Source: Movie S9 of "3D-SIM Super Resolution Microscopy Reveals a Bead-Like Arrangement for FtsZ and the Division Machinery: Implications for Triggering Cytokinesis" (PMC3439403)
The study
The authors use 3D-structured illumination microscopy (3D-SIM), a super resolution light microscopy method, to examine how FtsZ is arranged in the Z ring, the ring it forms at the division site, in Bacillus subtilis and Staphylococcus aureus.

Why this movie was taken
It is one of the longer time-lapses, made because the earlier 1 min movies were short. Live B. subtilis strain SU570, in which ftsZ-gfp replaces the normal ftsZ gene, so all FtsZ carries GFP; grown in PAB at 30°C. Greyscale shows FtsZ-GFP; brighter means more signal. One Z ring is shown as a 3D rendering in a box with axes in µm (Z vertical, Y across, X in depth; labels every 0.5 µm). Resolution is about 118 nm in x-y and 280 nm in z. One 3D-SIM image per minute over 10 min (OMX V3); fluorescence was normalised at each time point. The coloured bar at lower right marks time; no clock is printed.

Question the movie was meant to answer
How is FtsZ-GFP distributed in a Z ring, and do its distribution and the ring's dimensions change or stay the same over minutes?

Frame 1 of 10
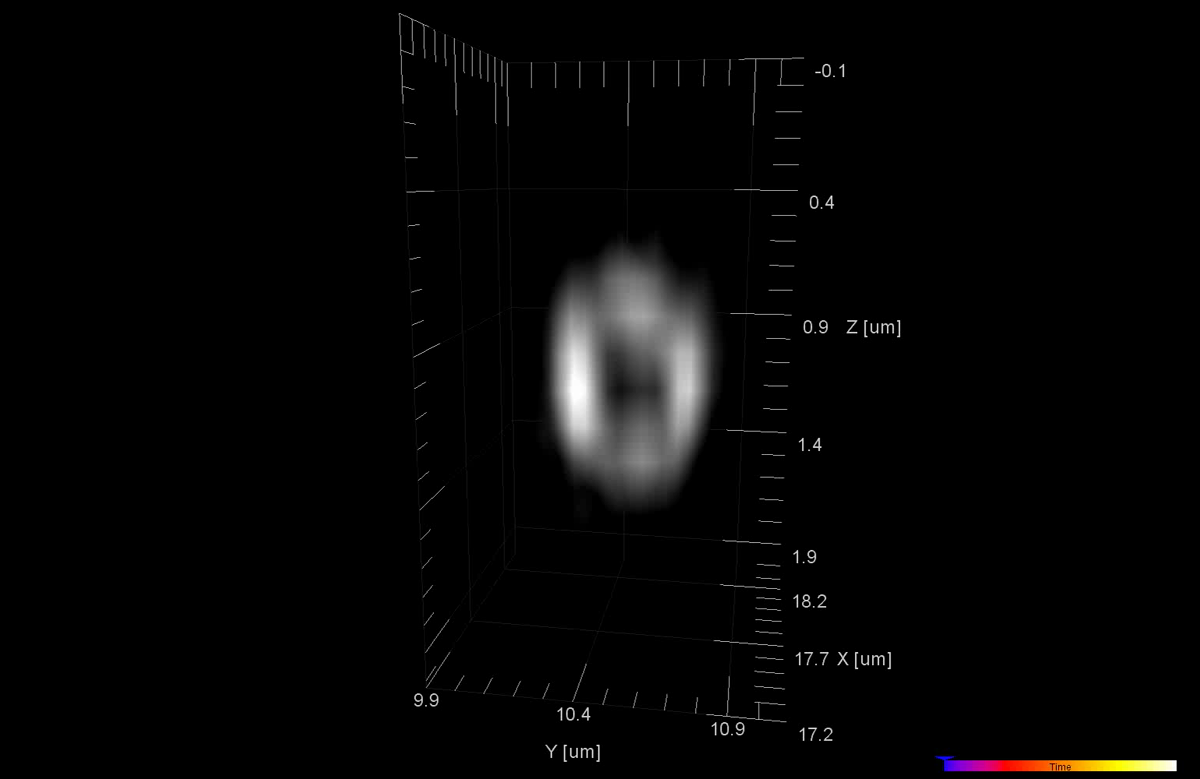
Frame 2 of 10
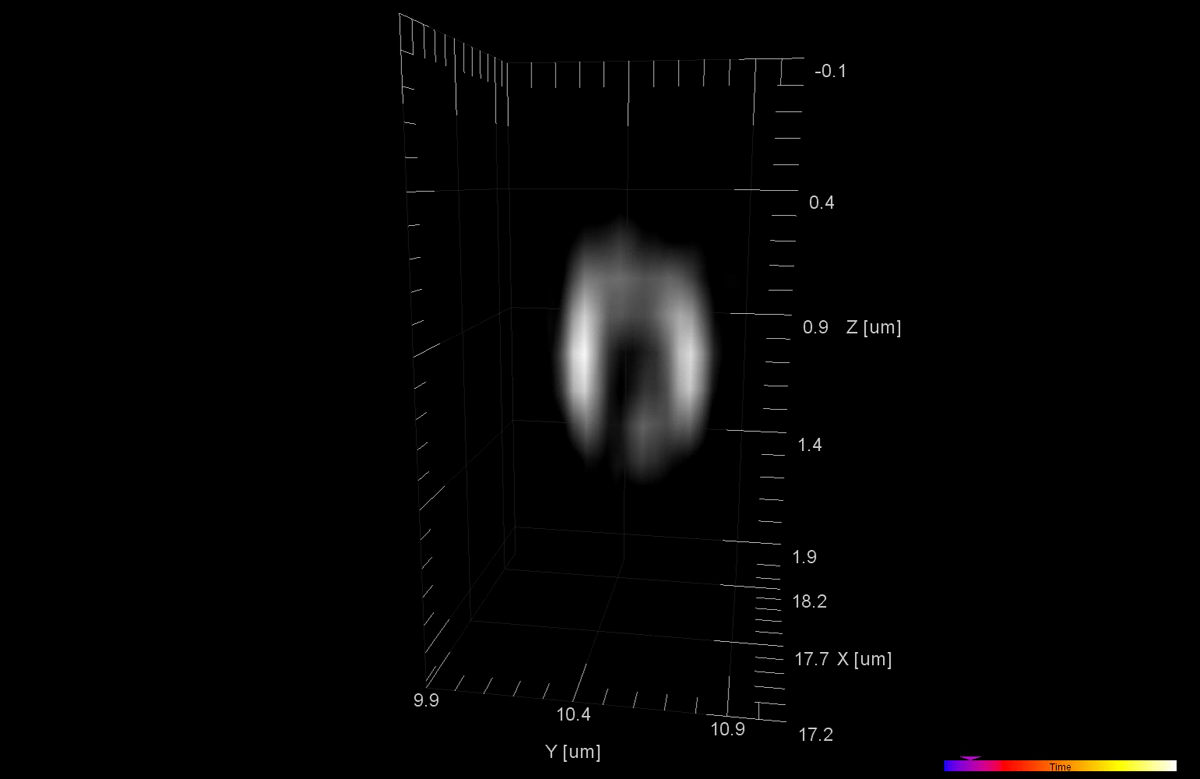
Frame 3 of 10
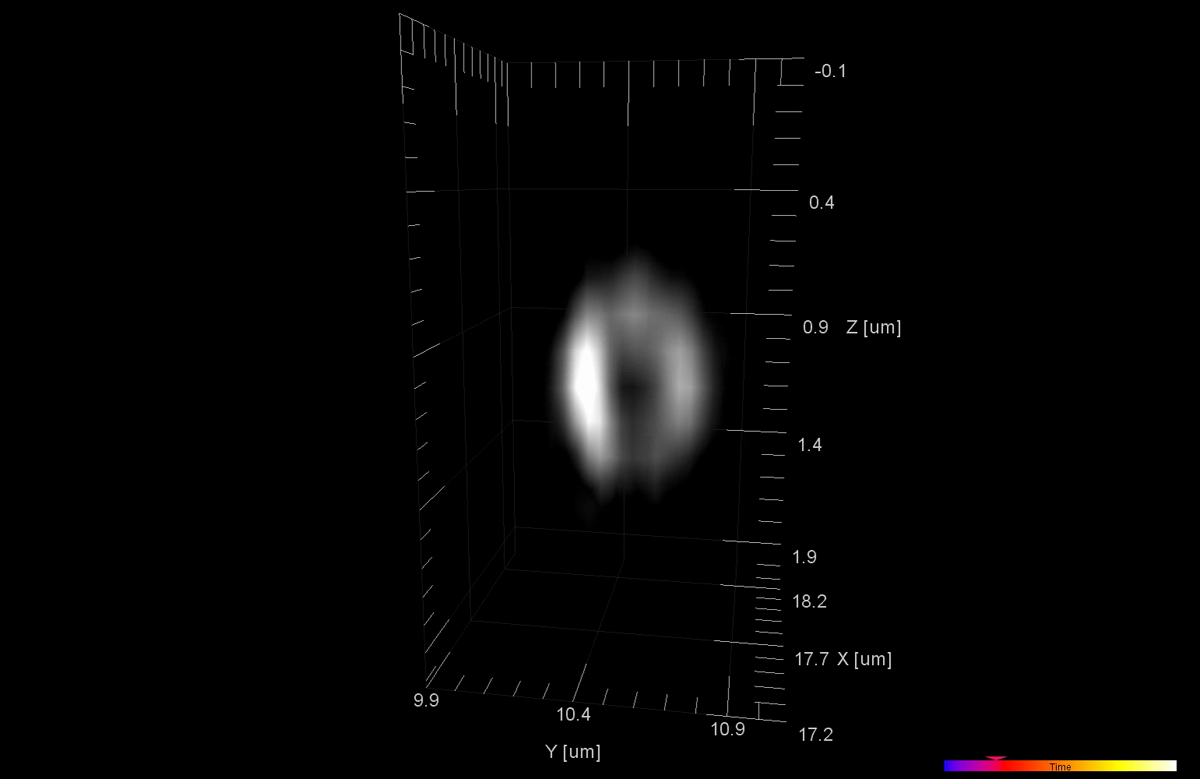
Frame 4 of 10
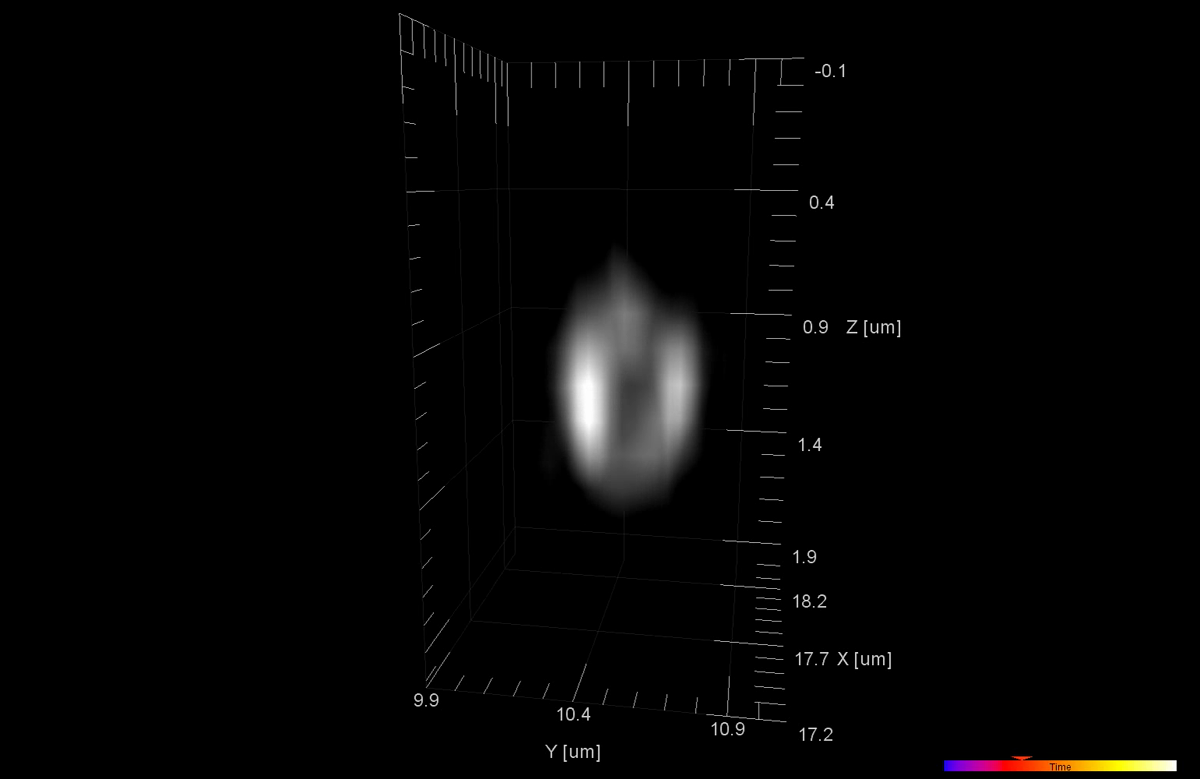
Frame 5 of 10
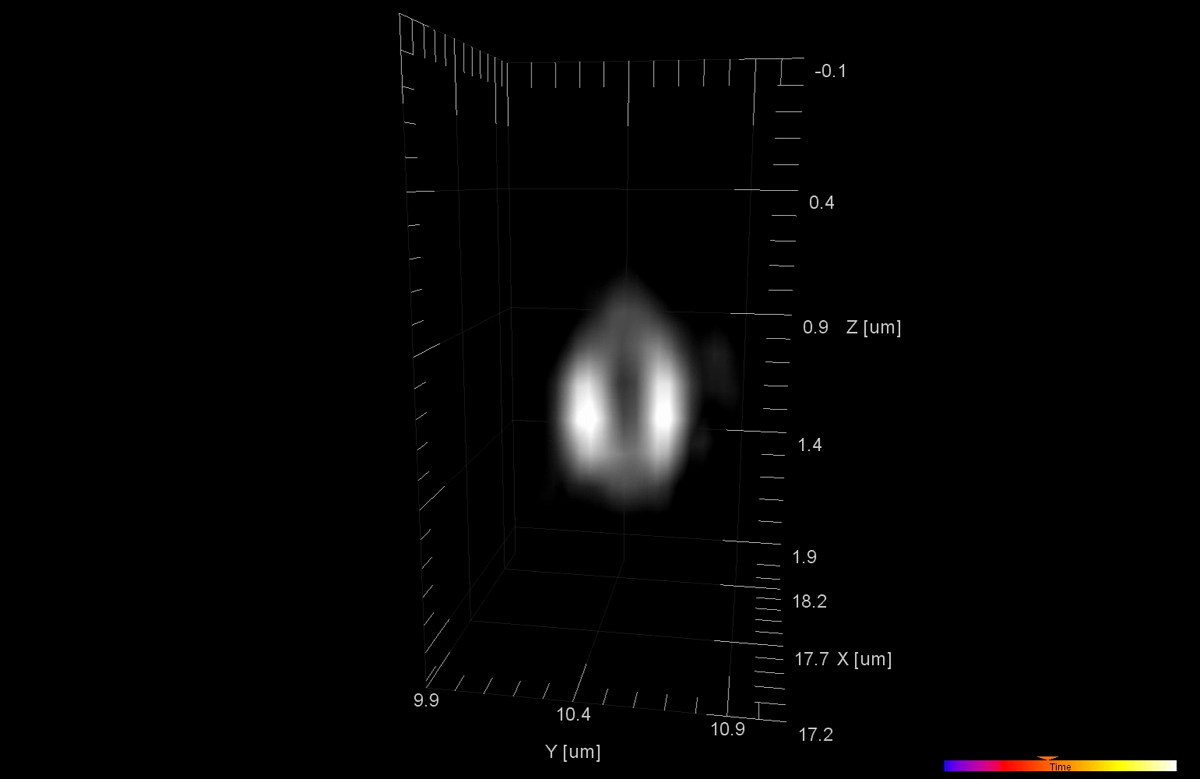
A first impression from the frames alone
The Z ring constricts during the series while its FtsZ keeps rearranging. Seen: flank peak spacing falls from about 0.42 to 0.19 µm by frame 9, the outer half-maximum width from about 0.56 to 0.36 µm, and the ring gets shorter. Over the same minutes the flank balance swings from one side to the other and the lower arc opens and refills. Inference: constriction does not need a fixed FtsZ arrangement, so a contractile or guiding structure would have to work while its FtsZ-rich sectors relocate. Known: FtsZ subunits turn over in seconds. A comparison ring described as non-constricting also remodels, so remodelling alone is not a sign of constriction.

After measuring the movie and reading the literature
Bacterial division ring shrinks while its protein shifts
In one bacterium imaged for about nine minutes, the division ring shrinks to roughly half its diameter while bright and dim parts of it keep changing, which is what the authors already say this movie shows.

What cannot be tested comes first. The movie shows one ring, without a membrane label, normalised at each time point and with no fixed-cell control. Envelope narrowing, FtsZ amount and the noise share of the pattern changes stay open.

The ring does close. Its two bright flanks approach in 9 of 9 steps, from 0.41 to 0.17 µm; outer width falls from 0.53 to 0.32 µm and height from 0.96 to 0.71 µm, and relative thresholds agree. I then blurred model rings at the stated resolution. Shrinking from about 450 to 250 nm reproduces the spacing, width and filling of the hole, and raises the height/width ratio 1.16-fold against 1.20-fold measured. A ring merely turning about the vertical would raise it 1.7-fold and not shorten. The model does not explain everything: measured rings are taller than it predicts, in S8 as well, and height rises in 3 of 9 steps. Blur also exaggerates late narrowing, so about 22 nm/min is a better estimate than 27.

The FtsZ pattern changes at every step. Left/right balance ranges from 1.48 in frame 3 to 0.67 in frame 8, and the lower arc dims at frames 2-3, refills at 4-5 and dims again at 6-7. But from about frame 7 the ring is below the 0.3 µm at which the authors say heterogeneity is hard to see, and frame 8 is saturated. The safe part is frames 1-6. S8 changes at least as much without losing height, although its lateral spacing falls from 0.75 to 0.62 µm, so it is an imperfect control. In S4 and S5 the change grows between 5 and 15 s, which favours real turnover over frame-by-frame noise, though drift could contribute. No FtsZ-rich sector is followed as it 'relocates'.

The source paper states all this: the legend calls S9 constricting, the Results report redistribution in all 99 rings, citing S8 and S9, and the Discussion and Figure 9B draw the same consequence. Figures 1 and 6 add membrane signal at constricting rings and dynamic rings in non-dividing cells. Later work tracked treadmilling at 27-28 nm/s in constricting B. subtilis rings and showed it is dispensable once constriction is under way.

Observation confirmed for one ring. The inference is partly supported: a fixed FtsZ pattern seems not to be needed, but force and guidance are untested. Narrowing did not correlate with unevenness, but nine steps are too few.

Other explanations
1. Yaw or tilt as the main cause of narrowing, 0.03. Against: the yaw model keeps height and takes the ratio from 1.16 to 1.99; measured height falls and the ratio rises 1.2-fold. For: S8's spacing falls 0.75 to 0.62 µm at constant height, which may be yaw, so yaw occurs in such data and could add a little here.
2. Normalisation, threshold or bleaching making the ring look smaller, 0.02. Against: peak spacing does not depend on brightness, and relative thresholds agree.
3. FtsZ lost from the outer edge only, with no envelope narrowing, 0.02. Against: the peaks themselves approach and the hole fills as in a shrinking ring. Not excluded without a membrane label.
4. Pattern changes that are only noise, focus, blur or cell motion, 0.2. For: saturation, normalisation, weak top and bottom arcs, ring below the authors' limit from frame 7, left/right lag-1 correlation 0.21 (p 0.58), so one-minute samples look independent, as noise also would. Against: in S4 and S5 the change grows from 0.135-0.155 at 5 s to 0.21-0.26 at 15 s, which frame-independent noise would not do. But cell drift would also grow with lag, and in S4 the change falls back to 0.13 at 35 s.

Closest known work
PMC3439403 (source; opened in passages): same movie, observation and inference. What is left as new is only a rate for this one ring.
PMC8079713 (opened in passages): nearest independent result. B. subtilis FtsZ-GFP in vertically held cells; most filaments treadmill in mature and constricting rings, median 27 nm/s in mature/early and 28 nm/s in late constricting rings; stopping treadmilling halts only 5% (N = 66) of initially constricting rings. Same: FtsZ moves during constriction. Differs: tracked filaments, many cells, perturbation. It also finds mature and constricting rings more uniform than nascent ones, which this movie cannot test.
PMC5603902 (opened in passages): restates the Strauss et al. result before and during constriction; argues from incomplete E. coli rings that the ring itself does not supply the force.
PMC10994842, PMC10994846 (not opened; search openings): synthase motion independent of FtsZ treadmilling.

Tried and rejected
Yaw or tilt as main cause (rejected with the forward model). Normalisation or threshold (rejected). Repeated or spliced frames (none). S8 as a flat control for width: rejected, its spacing drifts down; kept for height only. My first S8 measurement failed and a clipped box was used; re-measured in a check. Link between unevenness and narrowing rate: none found, n = 9. Trend of unevenness with time: rho -0.32, p 0.37. My earlier argument that Y and Z simply lose equal lengths was replaced by the model, because blur acts differently in the two axes.

